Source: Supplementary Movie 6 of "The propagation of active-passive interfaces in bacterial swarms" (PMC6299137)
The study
The authors grow swarms of the rod-shaped bacterium Serratia marcescens (strain ATCC 274; cells about 1 µm wide and 5–7 µm long) on agar. They use high-intensity, UV-containing light from a mercury lamp to immobilise the cells in a chosen region, making a boundary between motile (active) and immobile (passive) bacteria. They then film the boundary and the swarm after the light is switched off.

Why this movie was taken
2 µm polystyrene spheres were added to the colony as tracers, some of them lying among the immobilised cells. The spheres are presumably the round black objects; the grey texture is the dense bacterial layer. There is no fluorescent marker. Single panel, 20X objective (NA 0.45), played at 0.5x real speed; no clock is printed. Scale bar 15 µm. Not stated: the shape of the exposed region, where the boundary lies in the first frame, and the time since the light was switched off.

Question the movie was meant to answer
How, if at all, do tracer spheres at and near the boundary between active and passive bacteria move over time, and in which directions relative to it?

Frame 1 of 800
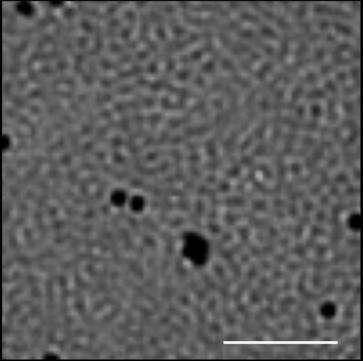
Serratia marcescens swarm cells live here as a crowded, thin wet layer on agar. In swarming Serratia generally, each rod is driven by rotating flagella, and neighbours align and push fluid together, so the population moves as short-lived jets and whirls. Intense UV-containing light can stop this propulsion, probably by damaging the flagellar motors or their energy supply. The stopped cells remain in place as a jammed, passive crowd that active neighbours can collide with, shear and perhaps erode. The 2 µm spheres cannot propel themselves, so any displacement beyond slight Brownian jitter would report forces from surrounding cells and fluid. The experiment asks whether spheres held among passive cells are released as the active swarm works at the boundary, and whether they then travel along it or across it.

At this moment bacteria fill the whole layer, with no cell-free gap. Locally parallel streaks suggest patches of aligned rods, though individual cells are barely resolved. Single spheres, a close pair and a larger dark body, probably several spheres clumped together, sit scattered within the layer. Active and passive cells look alike in a still image, so neither the boundary nor which spheres are trapped can be identified until movement reveals them.

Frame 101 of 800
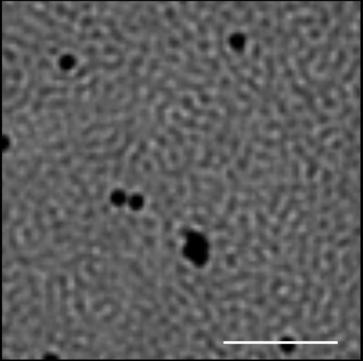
The movement now separates two populations. Toward the lower left the cells are passive: the same texture of rods persists throughout, and the spheres at the left and bottom edges stay put, as expected for a jammed crowd without propulsion. Toward the upper right the cells are active, with the rod pattern rearranging completely between views. The boundary therefore probably runs diagonally, close to the sphere pair and the clump.

Active cells carry free spheres over many micrometres. One at the lower right, if it is the same sphere throughout, goes down, back up and down again, while others come and go at the top. Such reversals fit transient jets and whirls better than steady drift or Brownian motion, and no preferred direction along the boundary is evident yet.

The pair and clump remain anchored, although the right-hand sphere shifts slightly toward its partner and the clump's upper outline changes. Active neighbours may be jostling them, but have not released them.

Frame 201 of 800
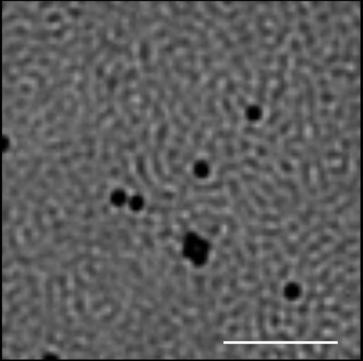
Active cells keep carrying free spheres to and from the boundary, without releasing those held on the passive side. The sphere at top centre, following the most plausible track, comes down toward the pair, is swept back up, then approaches again to within about 10 µm of them. Another enters from the active side, goes toward the boundary, then retreats. The lower-right sphere rises several micrometres before turning back slightly, and the upper-left one leaves. These looping paths again fit jets and whirls, with neither steady flow along the boundary nor capture by it. The lower-right sphere's mobility suggests that the boundary steepens below the clump, rather than running straight as I implied.

Passive cells at the lower left keep the same streak pattern, so they have not regained movement or been eroded there. The pair barely shifts, while the clump changes outline repeatedly in place, probably because active neighbours rock its exposed spheres against the jammed cells.

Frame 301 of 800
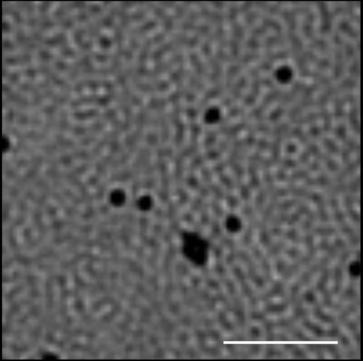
Active cells are now wearing the passive crowd back along its whole visible edge. The region whose rod pattern persists retreats by roughly 2 to 4 µm, most clearly below the clump, and about a tenth of the passive area is lost. The retreating edge leaves the clump about 5 µm outside, although its base does not move. The right member of the pair steps about 1 µm away from its partner early in the interval, as the edge reaches it, and its jitter grows. Its partner, now within about half a micrometre of the edge, stays put, as do the deeper cells at the lower left.

In the active swarm, the two upper spheres are carried toward the upper left, roughly along the boundary, then turn away from it and return rightward. They touch or nearly touch, then separate to about 10 µm. This shared clockwise loop suggests a whirl 6 to 9 µm from the edge, though identities could have swapped at closest approach. The lower-right sphere comes up beside the clump, then is swept down and out of the field. A second sphere enters at the right, travels in to the clump's side and slows there. It lingers without being captured.

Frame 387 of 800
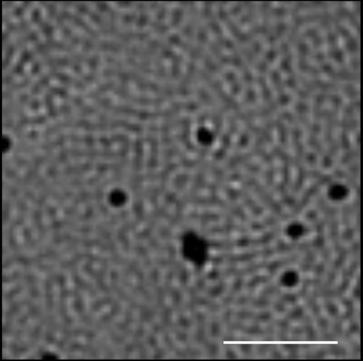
Active cells have now freed the right member of the pair, supporting the idea that it sat in a yielding edge. It first closes up to its partner and creeps about 2 µm around it, from below to above, jittering several times more from moment to moment than it did at the start. It is then carried quickly upward and away into the swarm, turning right to end about 14 µm from its partner. Collisions and shear probably loosened the neighbouring rods until a passing jet took the sphere. The path leads across the boundary into the active side, not along it.

The partner does not move, nor do the spheres at the left and bottom edges, and the passive cells at the lower left keep their pattern. The edge retreats only slightly further, so the partner and the left-edge sphere now lie within about 1 µm of it. The clump stands about 6 µm outside, surrounded by active cells, yet shifts only in outline, so passive rods no longer explain its hold; it probably sticks to the agar. The free sphere beside it is swept down, sideways and back up without being captured, while others loop through the swarm.

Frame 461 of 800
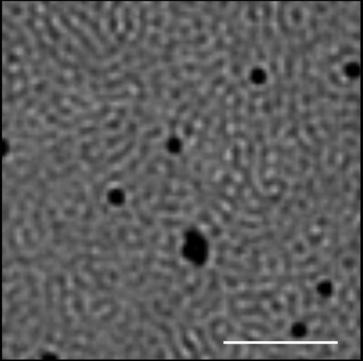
Active cells now carry a free sphere along the edge region, the clearest example so far. It is swept in past the clump, then moves up and left in a fairly continuous path of about 14 µm, from about 11 µm outside the passive cells to about 5 µm, until it lies roughly 5.5 µm from the stationary partner sphere. There it turns away and is carried up and rightward into the swarm. A jet deflected by the jammed cells, or the edge of a whirl near them, would explain this. An earlier pair also went this way before turning off, so flow along the edge may recur, but two cases do not show a steady current.

The sphere freed earlier moves farther up and right, with no return to the passive cells. Another comes toward the clump at lower right, then veers away uncaptured.

The passive crowd keeps shrinking: its persistent pattern loses another tenth of its area, and its edge now lies about 8 µm behind the clump. The clump nevertheless holds its place inside the swarm. The partner also stays put, close to the edge, and the deeper cells at the lower left keep their pattern. The left-edge sphere slips about half a micrometre downward late on, probably because the edge has reached it.

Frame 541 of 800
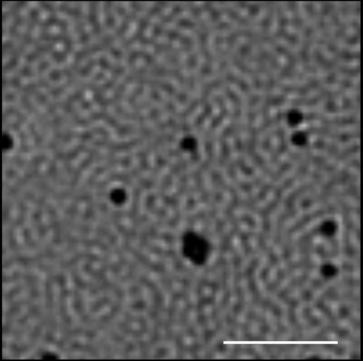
Active cells now appear to be loosening the passive edge around a second sphere. The edge has reached the sphere at the left border, which slipped slightly downward before and now creeps about 0.7 µm back up and slightly inward in small steps. It is still held, but neighbouring rods probably yield as the swarm pushes on them. The freed sphere's former partner also sits at the edge, a small patch of passive rods still clinging to it; it shifts only about 0.3 µm but jitters more than before. The clump stays in place out in the swarm, and the cells deeper at the lower left keep their pattern.

Near the partner, the free sphere retreats upward, then swings down to about 9 µm from it. It is carried about 4 µm left and slightly up, passing within 7 µm of the partner, roughly along the boundary, then swept back right. This third short run along the edge again ends in reversal, fitting whirls better than a steady current. Farther out, the sphere released earlier is carried rightward and leaves the field, without having returned to the edge. Two newcomers meet side by side, probably by chance. None visibly becomes trapped.

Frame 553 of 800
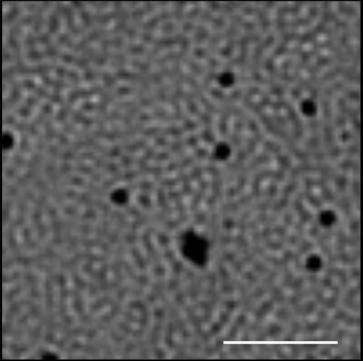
Active cells have possibly formed a counterclockwise whirl of about 10 µm or more out in the swarm. The two newcomers that met are pulled apart from about 3 to 11 µm: the upper is carried about 10 µm, to the left and upward and increasingly leftward, while the lower goes right, up, and finally slightly left. Meanwhile, the free sphere nearest the freed sphere's former partner moves about 4.5 µm rightward, quickly at first and then slowly. These three paths fit the top, right and lower sides of one whirl, though its left side carries no tracer, so separate jets remain possible. The split also supports a chance meeting rather than sticking.

The rightward sphere starts about 10 µm outside the passive edge and is carried away from it, opposite to the earlier upper-left runs, and the earlier shared loop was clockwise. That weakens the case for a fixed edge current.

At the passive edge, the former partner and left-edge sphere stay put within measurement error, so loosening at the left edge does not visibly continue. The clump, isolated in the swarm, only changes outline.

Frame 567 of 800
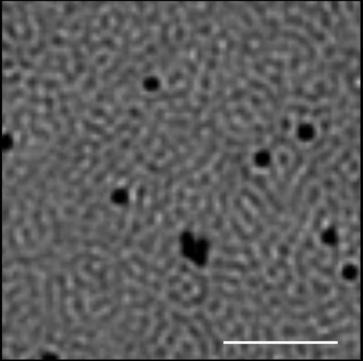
Active cells have probably broken up the whirl proposed earlier, or reorganised it into separate jets. The upper sphere is carried almost 10 µm left, quickly at first, then stalls instead of descending the whirl's left side. The sphere on its right side, which had been rising, hesitates and is then taken about 3 µm down, opposite to a counterclockwise turn. Only the sphere between them and the former partner still fits: it pauses, then resumes rightward by about 5 µm, away from the boundary.

At lower right, swarm flow brings two free spheres to within about 4 µm and then separates them, so neither is captured by the other.

The former partner and the left-edge sphere stay put although both now lie right at the edge of the passive cells, so the rim still grips them. The bottom sphere is still deep inside and does not move. The clump, well outside in the swarm, holds its base while a notch deepens on its upper side, probably because active neighbours push its exposed spheres apart. No sphere is seen leaving it, so this is rearrangement rather than release.

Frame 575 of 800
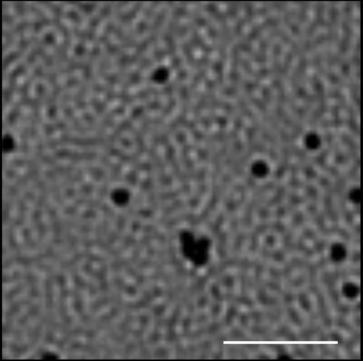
Active cells on the right now move largely together, probably as one broad stream. The four free spheres there all go down, by about 1.4 µm nearer the centre and 2.4 µm at lower right. The two lower-right spheres stay about 5 µm apart as they descend, quickly at first and then slowing, so the same flow probably carries both. The sphere that had been moving away from the boundary goes briefly right, then turns down and left. The upper sphere, stalled earlier, is taken about 1.7 µm up and right, the opposite way, so the stream does not span the swarm. Such divergence supports the loss of the earlier whirl.

The passive edge has receded, so the lower-right spheres are about 25 µm out and the stream reports flow in the open swarm, not a current at the boundary. New spheres enter at the right and bottom edges.

The former partner and left-edge sphere hold at the edge, the bottom sphere holds deep inside, and the passive cells at lower left keep their pattern. The clump's notch persists over a fixed base without releasing a sphere.

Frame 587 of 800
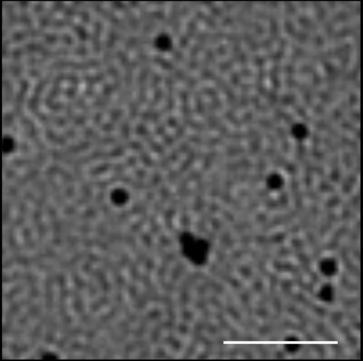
Active cells have split the broad downward stream into local turning flows. Well inside the swarm, a small counterclockwise whirl has probably formed. The two spheres right of centre both pause, then one is carried about 2.6 µm down and right while the other goes about 2.2 µm up and left. They stay 7 to 8 µm apart and swing around a nearly fixed midpoint, which one rotating patch explains better than two unrelated jets. The upper sphere is also swept about 4.4 µm up, fastest midway, and veers slightly left.

At lower right, the flow turns leftward and draws two spheres from about 5 to 3.5 µm apart, while the sphere entering at the bottom goes up, then right. These spheres are too far out to report on the boundary itself; they show only that the swarm shares no single heading.

The former partner and left-edge sphere hold at the passive edge, and the bottom-left sphere holds deep inside. The patch of passive rods around the partner has thinned, leaving it at the outer rim. The clump's notch narrows again over a fixed base, showing that its spheres shift reversibly rather than steadily separating.

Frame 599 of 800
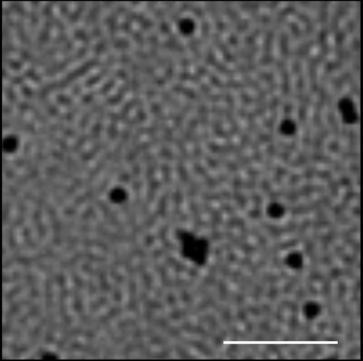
Active cells have broken up the small whirl proposed last time. Its two spheres at first keep turning counterclockwise, the upper going left and slightly up, the lower down and right, but they separate from about 7 to 11 µm. Late on both reverse sideways, the upper coming back right and down and the lower veering left, so the rotating patch probably lasted only briefly.

At lower right, swarm flow parts the two spheres it had drawn together, from 3.5 to 7 µm. The upper is carried about 4.5 µm left toward the clump, then turns upward, still more than 20 µm outside the passive cells; the other goes left, then down. The sphere below them leaves the field down and rightward. No shared heading emerges.

Two touching spheres enter from the right and move inward together, tilting slightly, so they may be stuck together.

At the passive edge, the left-edge sphere creeps about 0.3 µm inward, suggesting renewed slight yielding there. The former partner and bottom-left sphere hold. The clump's upper-left tip shifts outward over a fixed base, without release.

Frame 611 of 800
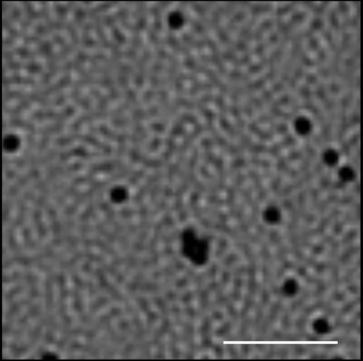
Active cells on the right have probably formed another downward stream, like the earlier short-lived one. It carries the two newly entered touching spheres about 7 µm down, with a slight leftward drift. It also takes both lower-right spheres down by 2 to 3.5 µm, one of them pausing first. The stream is local and far from the passive cells: the two former whirl partners show no shared rotation, one going about 2 µm right and then stalling, the other barely creeping down, while the top sphere drifts up and left.

The touching spheres stay together for most of the descent but part late, from about 1.6 to 3 µm between centres. My suggestion that they were stuck now looks wrong; shear within the stream probably separated them.

The clump's outer tip draws back about 1 µm, so its shift was reversible. The former partner and left-edge sphere stay at their sites on the rim, though the partner jitters several times more than it did when buried, so its neighbours are loosening. The bottom-left sphere and the deeper passive texture persist.

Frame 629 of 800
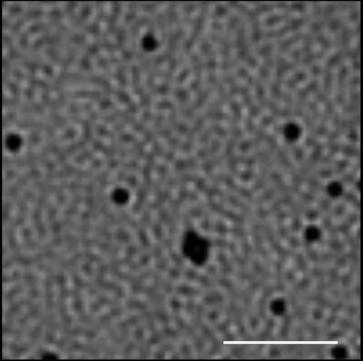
Active cells have mostly broken up the downward stream, with its tracers now diverging. The sphere right of the clump pauses, then is swept about 6 µm right and down, quickly at first and then slower, deeper into the swarm. The one below it goes about 2.7 µm left, stalls, and late on is carried about 2.5 µm down and rightward; its closest approach leaves it more than 15 µm outside the passive cells, so this is no test of capture. One member of the parted pair descends about 4 µm, veering right then left; the other apparently leaves the field, further evidence against sticking. The lowest sphere exits downward, so the one now at lower right is likely a newcomer. The top sphere goes left and down, reversing its rise.

At the passive rim, the left-edge sphere and former partner shift only about 0.3 µm, while the bottom-left sphere and deeper lower-left texture hold. The jam therefore still resists where it remains. The clump's notch closes over an unmoved base, another reversible rearrangement.

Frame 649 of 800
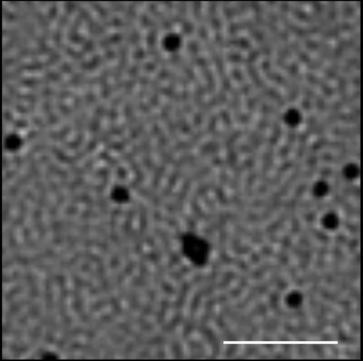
Active cells on the right have probably formed another small counterclockwise whirl well inside the swarm. Of two neighbouring spheres, the upper is carried left and then down while the lower goes right and then up. Their midpoint barely moves as they close from about 6.5 to 4.4 µm, so inward flow accompanies the turning. A third sphere enters at the edge and rises beside them, fitting the whirl's right side. Late on the upper sphere reverses up and right, so the rotation may already be failing.

The lower sphere nearest the clump dips, returns and stalls, then late on is swept about 2.7 µm rightward, farther into the swarm. The lowest goes up and right and leaves the field. The top sphere turns back about 3 µm rightward, and the one right of centre rises about 2 µm, ending its descent.

The left-edge, bottom-left and former partner spheres hold within about 0.3 µm. Yet the persistent rod pattern now ends about 3 µm short of the partner, which probably sits in a fringe of slow but already rearranging rods. The clump's upper tip shifts outward over a fixed base, without release.

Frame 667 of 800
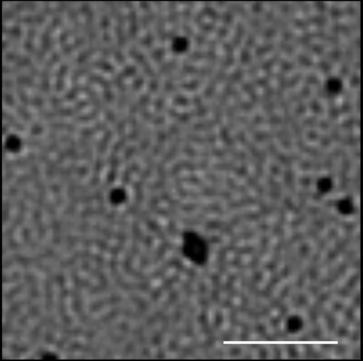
Active cells have probably let the small whirl at the right fail, as its late reversal suggested. The lower of its two spheres still swings about 2.7 µm up and right, but the upper barely moves instead of circling the opposite way. The line between them turns counterclockwise while their midpoint drifts, which fits unequal push on two tracers better than intact rotation. The third sphere stops rising and leaves the field.

A separate jet takes the sphere above them first up, then quickly right, about 7 µm in all and away from the boundary, before it stalls. At lower right, the sphere last swept rightward now descends about 3 µm, nearly 20 µm outside the passive cells. The top sphere wanders by about 1 to 1.5 µm. Neighbouring tracers thus share no lasting direction.

The left-edge and bottom-left spheres hold. The former partner shifts about 0.4 µm left, toward the passive side, and jitters far more than when it was buried, so its surroundings are giving way although it has not left. The clump's upper tip juts out, then draws back, without release.

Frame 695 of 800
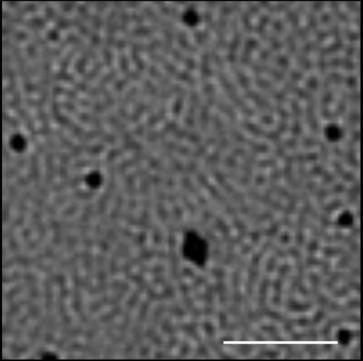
Active cells have now mobilised the freed sphere's former partner, so a second held tracer is coming loose after a period of growing jitter. The partner first stays put, then creeps up and left by almost 4 µm, roughly along the boundary and about 3 µm outside it, bending upward later. Its small, steady steps contrast with swarm tracers, one of which is swept several micrometres in a late burst. Probably it is being pushed through the loosened, still crowded fringe rather than riding an open jet. The move is too recent to show a lasting edge current.

The left-edge sphere creeps about 0.9 µm inward, then slips slightly back, while the lasting rod pattern near it draws back. The bottom-left sphere and deeper lower-left texture hold, so yielding remains confined to the edge. The clump keeps its base out in the swarm.

In the swarm, the upper-right sphere goes up and left before plunging about 7 µm down, and another descends below it. The top sphere instead rises about 3.5 µm, mostly late, so flow remains local.

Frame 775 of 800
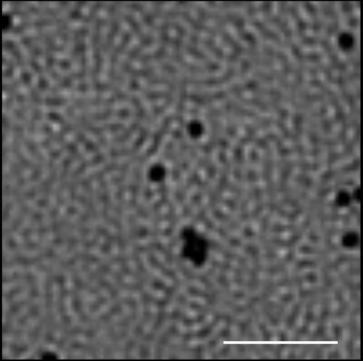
Active cells have now fully released both spheres that were held at the edge. The former partner's creep along the boundary was only a prelude: it inches up about 1.5 µm, then is swept roughly 11 µm up and right into the swarm. It drifts right, then turns down and left, and slows about 9 µm from the passive cells. Escape again runs across the boundary rather than along it, although the swarm later brings the sphere part of the way back. The left-edge sphere creeps about 1 µm inward, then is carried up and left and leaves through the side of the field. The sphere now at the upper left is a newcomer, since it entered while the other was still in view.

Meanwhile, a jet brings a sphere in from the right edge leftward, then upward past the partner. They stay about 7 µm or more apart and neither is trapped; the partner is the lower of the two.

The passive edge has drawn back below the left-edge sphere's old site. Passive cells deeper at the lower left keep their pattern and the bottom-left sphere holds, so loss is confined to the edge. The clump's lobes rearrange over a fixed base.

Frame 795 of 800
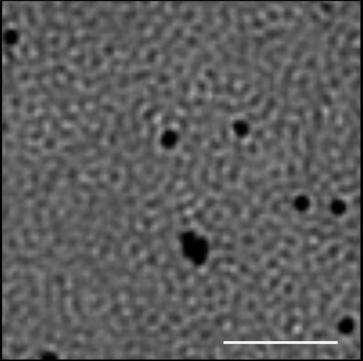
Active cells have possibly formed a short-lived clockwise whirl more than 10 µm across, out in the swarm. The two spheres near the centre, the lower of them the former partner, barely move at first. Then the partner is carried about 4.8 µm up and slightly right while the upper is swept about 6 µm right and finally turns down. Over the same fast phase, a sphere at the right travels about 5 µm leftward, then slows, with a second following it in. These paths fit the whirl's left, top and lower sides. Its right side is less certain: the upper-right sphere first descends about 5 µm, but then reverses upward and leaves, so separate jets remain possible. Earlier whirls mostly turned the other way, so no fixed handedness is evident.

The former partner is not recaptured: from about 9 µm outside the passive cells it is carried away again, to about 14 µm. Passive cells deeper at the lower left keep their streaks and the bottom-left sphere holds. The clump again only changes outline over a fixed base.

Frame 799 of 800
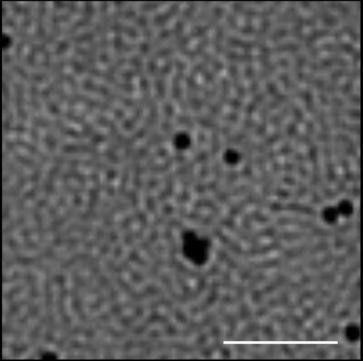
Active cells have broken up the clockwise whirl proposed last time, at least on its lower side. The sphere travelling leftward there reverses and is carried about 4 µm right and slightly down, almost touching the one behind it; there is no sign yet whether they stick. Near the centre, the former partner goes about 1.7 µm right while its neighbour drops about 4 µm down and slightly left. They close from about 9.5 to 7 µm and the line between them still turns clockwise, so a smaller turning patch may survive there.

Passive cells at the lower left keep their streaks, the bottom-left sphere holds, and the clump's notch reopens over a fixed base. Across the movie, then, the whole visible edge has retreated, by roughly 9 to 11 µm, and about half of the passive area has joined the swarm. Three spheres were released as the edge reached them, each carried off into the swarm. Runs along the edge occurred, but repeatedly reversed, so this movie gives no clear evidence for a steady boundary current.

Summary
In a crowded *Serratia* layer, active rods, probably driven by flagella, push neighbours and fluid into brief jets and whirls. Passive rods, stopped by UV-containing light, form a jam at the lower left that holds tracer spheres. The jam shrinks throughout: its edge retreats by roughly 9 to 11 µm over the movie and about half of its visible area is lost, while deeper cells keep their pattern.

Held spheres are released one by one as the edge reaches them. The pair's right member starts about 2.5 µm inside, steps aside by frame 301 and is swept into the swarm by 387. The former partner creeps along the boundary by 695 and escapes by 775. The left-edge sphere slips from about 461 and is carried up and left out of the field near 770. The bottom-left sphere, deep inside, barely moves.

The clump starts on the boundary and stands in the swarm from about 301, yet its base stays fixed. Free spheres loop throughout. Times are frame numbers because no clock is printed.

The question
Spheres deep among passive cells barely move. As the edge nears, held spheres wiggle more: the partner's jitter grows roughly tenfold before it moves. They then creep by 1 to 4 µm and are swept off in seemingly open flow. The two escapes followed longest cross into the swarm (frames 301–387 and 695–775), the second after creeping almost 4 µm roughly along the edge. The left-edge sphere also leaves up and left, into the swarm.

Free spheres near the edge move along it, toward it and away. The clearest run along it covers about 14 µm (before 461) and reverses. The downward streams at the right (575, 611) run about 20 µm or more outside the passive cells and say nothing about the edge. No free sphere is visibly captured. Where the rod pattern itself can be followed, flow within 8 µm of the edge averages close to zero along it, though fast patches are poorly sampled.

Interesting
First, edge-held spheres wiggle and creep before escaping. Neighbouring rods may gradually unjam through shear, or recover motility. Loss from the edge inward, with the interior unchanged, favours erosion, and in the study's companion dissolution movie a passive disc likewise shrinks inward. Less-exposed rim cells could still recover first. Tracking labelled rim cells, with and without active neighbours, would separate these.

Second, the clump keeps its base for hundreds of frames after the passive cells around it have gone, while its exposed lobes shift and return. Passive rods therefore cannot be its lasting anchor; it probably sticks to the agar, with loosely attached spheres on top. Focal sections, or clumps placed wholly within the swarm, would test this.

Third, small whirls of both senses possibly form in the swarm, about 10 µm or more across (301, 553, 795). Only the first lies within about 10 µm of the passive edge, so the edge need not cause them. Confidence is low, since few tracers define each whirl. Velocimetry on the raw, full-rate movie could measure their size, lifetime and bias by distance from the edge.

